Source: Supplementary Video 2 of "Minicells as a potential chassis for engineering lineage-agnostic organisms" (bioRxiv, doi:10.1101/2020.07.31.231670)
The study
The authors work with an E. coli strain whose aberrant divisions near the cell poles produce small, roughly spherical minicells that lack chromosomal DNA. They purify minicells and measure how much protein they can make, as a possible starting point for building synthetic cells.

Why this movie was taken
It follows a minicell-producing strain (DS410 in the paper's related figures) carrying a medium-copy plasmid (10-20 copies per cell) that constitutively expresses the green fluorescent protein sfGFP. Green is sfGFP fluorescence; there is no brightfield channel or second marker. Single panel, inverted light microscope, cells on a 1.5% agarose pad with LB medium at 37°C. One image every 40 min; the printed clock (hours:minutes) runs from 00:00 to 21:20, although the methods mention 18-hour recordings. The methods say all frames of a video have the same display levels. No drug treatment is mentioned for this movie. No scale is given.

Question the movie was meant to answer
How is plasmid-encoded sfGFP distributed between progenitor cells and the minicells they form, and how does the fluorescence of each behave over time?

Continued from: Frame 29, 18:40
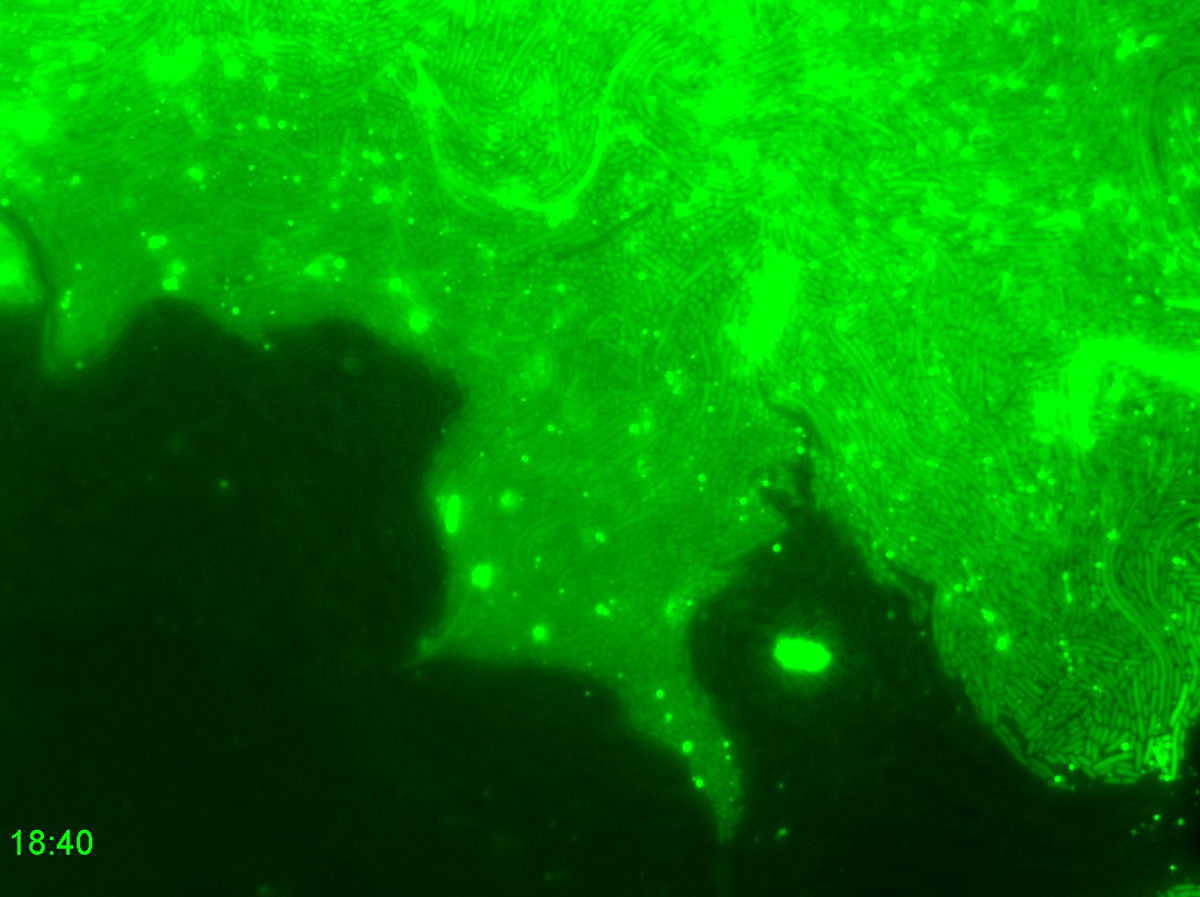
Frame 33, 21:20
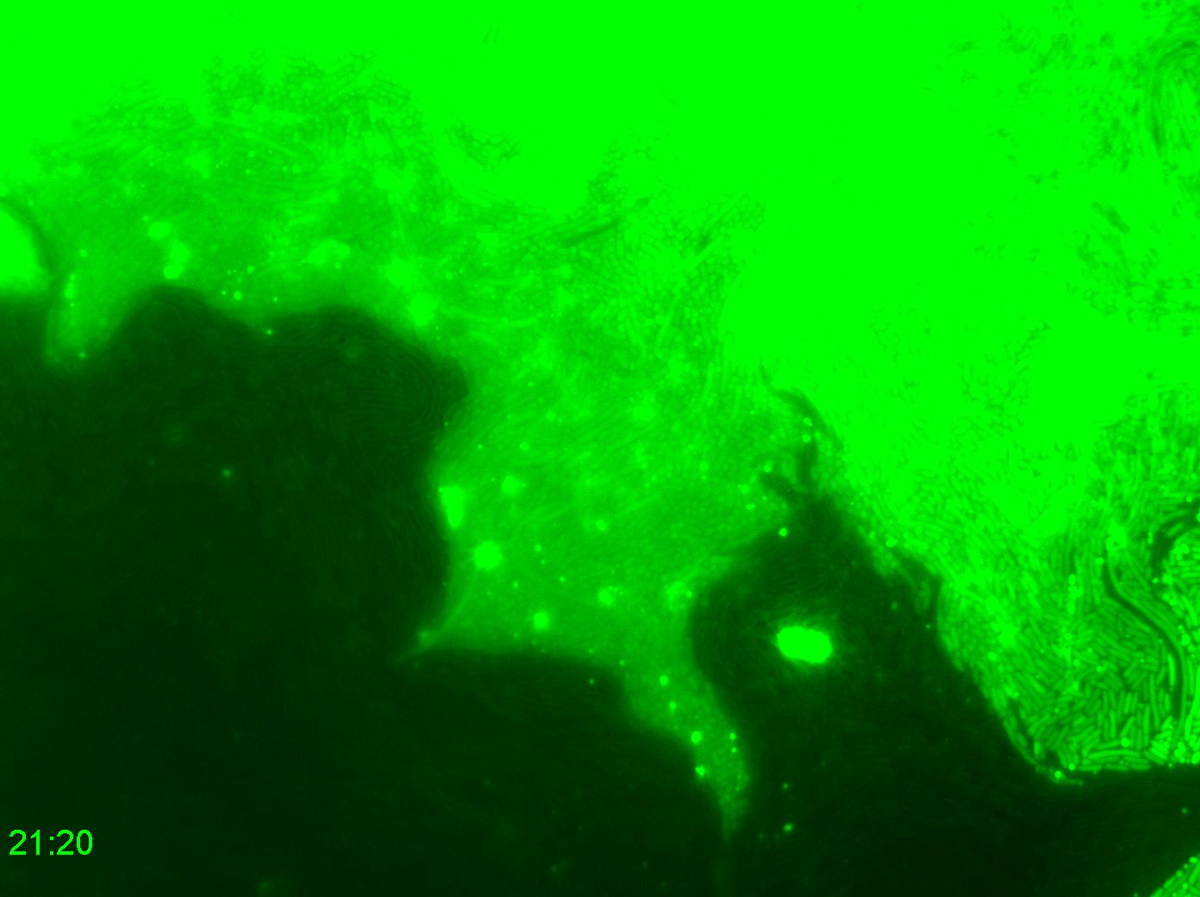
The rods keep accumulating sfGFP after the population has almost stopped spreading. The upper and right-hand rods brighten until most saturate by 21:20. Two minicell-like spots among the nearly dark cells gain only about 6 to 13%, so rising illumination can explain little of this. Constitutive synthesis with little dilution fits, helped by stacking and stray light. The dim colony brightens by about 20% and stays mostly below saturation, perhaps through fewer plasmids or a thinner cell layer.

The lobe's front has stalled, filling only sideways along its lower edge, where rods lie against a straight margin formed by the nearly dark cells. Its other rods approach the brightness of the early bright ones, which fits growth arrest spreading. Between 20:40 and 21:20 one long cell in the S-shaped files goes dark along most of its length while its neighbours hold their places: it probably lysed and lost its sfGFP.

Minicells at the dim colony's tip remain bright, suggesting retained or renewed sfGFP. Most others lose contrast against brightening rods, so saturation prevents a final comparison. The nearly dark cells stay far dimmer than every bright lineage, so their low sfGFP is lasting. The isolated large cell stays saturated without growing, as expected of stable sfGFP without dilution.

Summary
DS410 is known to lack working Min, so FtsZ can divide cells beside a pole and release minicells without chromosomes. Multicopy plasmids can enter minicells, while sfGFP in every compartment reflects synthesis against growth dilution.

At 00:00 most progenitors saturated the display, but one rod was dim. That rod grew most vigorously: its sfGFP fell about 40% by 02:40, then nearly levelled off while the colony kept multiplying, so it had kept the plasmid. Two bright rods divided by 03:20 and 04:00 and dimmed. Most larger bright cells hardly grew, and two short bright rods probably lysed. Probable minicells appeared at the dim colony's tips from 04:00 and in all growing lineages by 08:00, often far brighter than nearby rods. By 10:40 the dim rods reached about three quarters of the other lineages' brightness.

A nearly nonfluorescent colony also grew in from 05:20. It pressed on the dim colony by 09:20, moved the isolated bright cell by 10:40 and later enclosed the dim colony and spread beneath the right-hand lobe. Most bright expansion slowed after about 12:00, although one lobe facing bare pad grew until about 17:20. Rods brightened steadily as spread slowed, and many saturated by 21:20. Continued synthesis with weaker dilution fits best, though stacking and stray light add signal. The dim lineage brightened less.

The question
The movie answers partly. Between 05:20 and 10:40, sfGFP was unevenly distributed: growing progenitors were dim, while minicells ranged from faint to much brighter than the rods. Several minicells brightened by 08:00, one roughly fourfold from 05:20 to 06:40, suggesting synthesis after release, probably from inherited plasmids. Growing progenitors first dimmed, held roughly steady, then brightened from about 08:00 to 21:20; nongrowing large cells stayed saturated. Minicells persisted without obvious collective fading, but lost contrast as rods brightened (16:00 to 21:20).

Saturation, 40-minute intervals and crowding limit individual tracking. Without plasmid or membrane labels, the movie cannot separate plasmid inheritance from protein inheritance, or confirm every small spot as a minicell.

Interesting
1. A nearly dark neighbour shares the pad and outlines the bright colonies. Its aligned rods are visible at low signal, so its presence is high confidence; plasmid loss as the cause is only moderate, since silenced expression would look the same. Plasmid-free cells are known to overgrow plasmid-bearing ones without selection [PMC3061898]. Plating on and off selection, or a chromosomal second marker, would test it. Its pressure also means that the bright colonies' stalls need not be nutrient exhaustion.

2. Founder brightness runs opposite to growth: the dimmest grew most, while large saturated cells stayed nearly static and two short bright rods probably lysed. Expression burden could cause this, but so could earlier damage that stopped dilution. Low confidence with so few founders; compare many, using an sfGFP-null plasmid and unsaturated imaging.

3. Late brightening differs by lineage, strongest in the upper and right-hand population, which includes a colony from outside the field. Inherited plasmid number or local physiology could explain it, but so could layer thickness. Low confidence in the cause; single-layer microfluidics with plasmid counting and a second, constitutive chromosomal reporter would separate these.

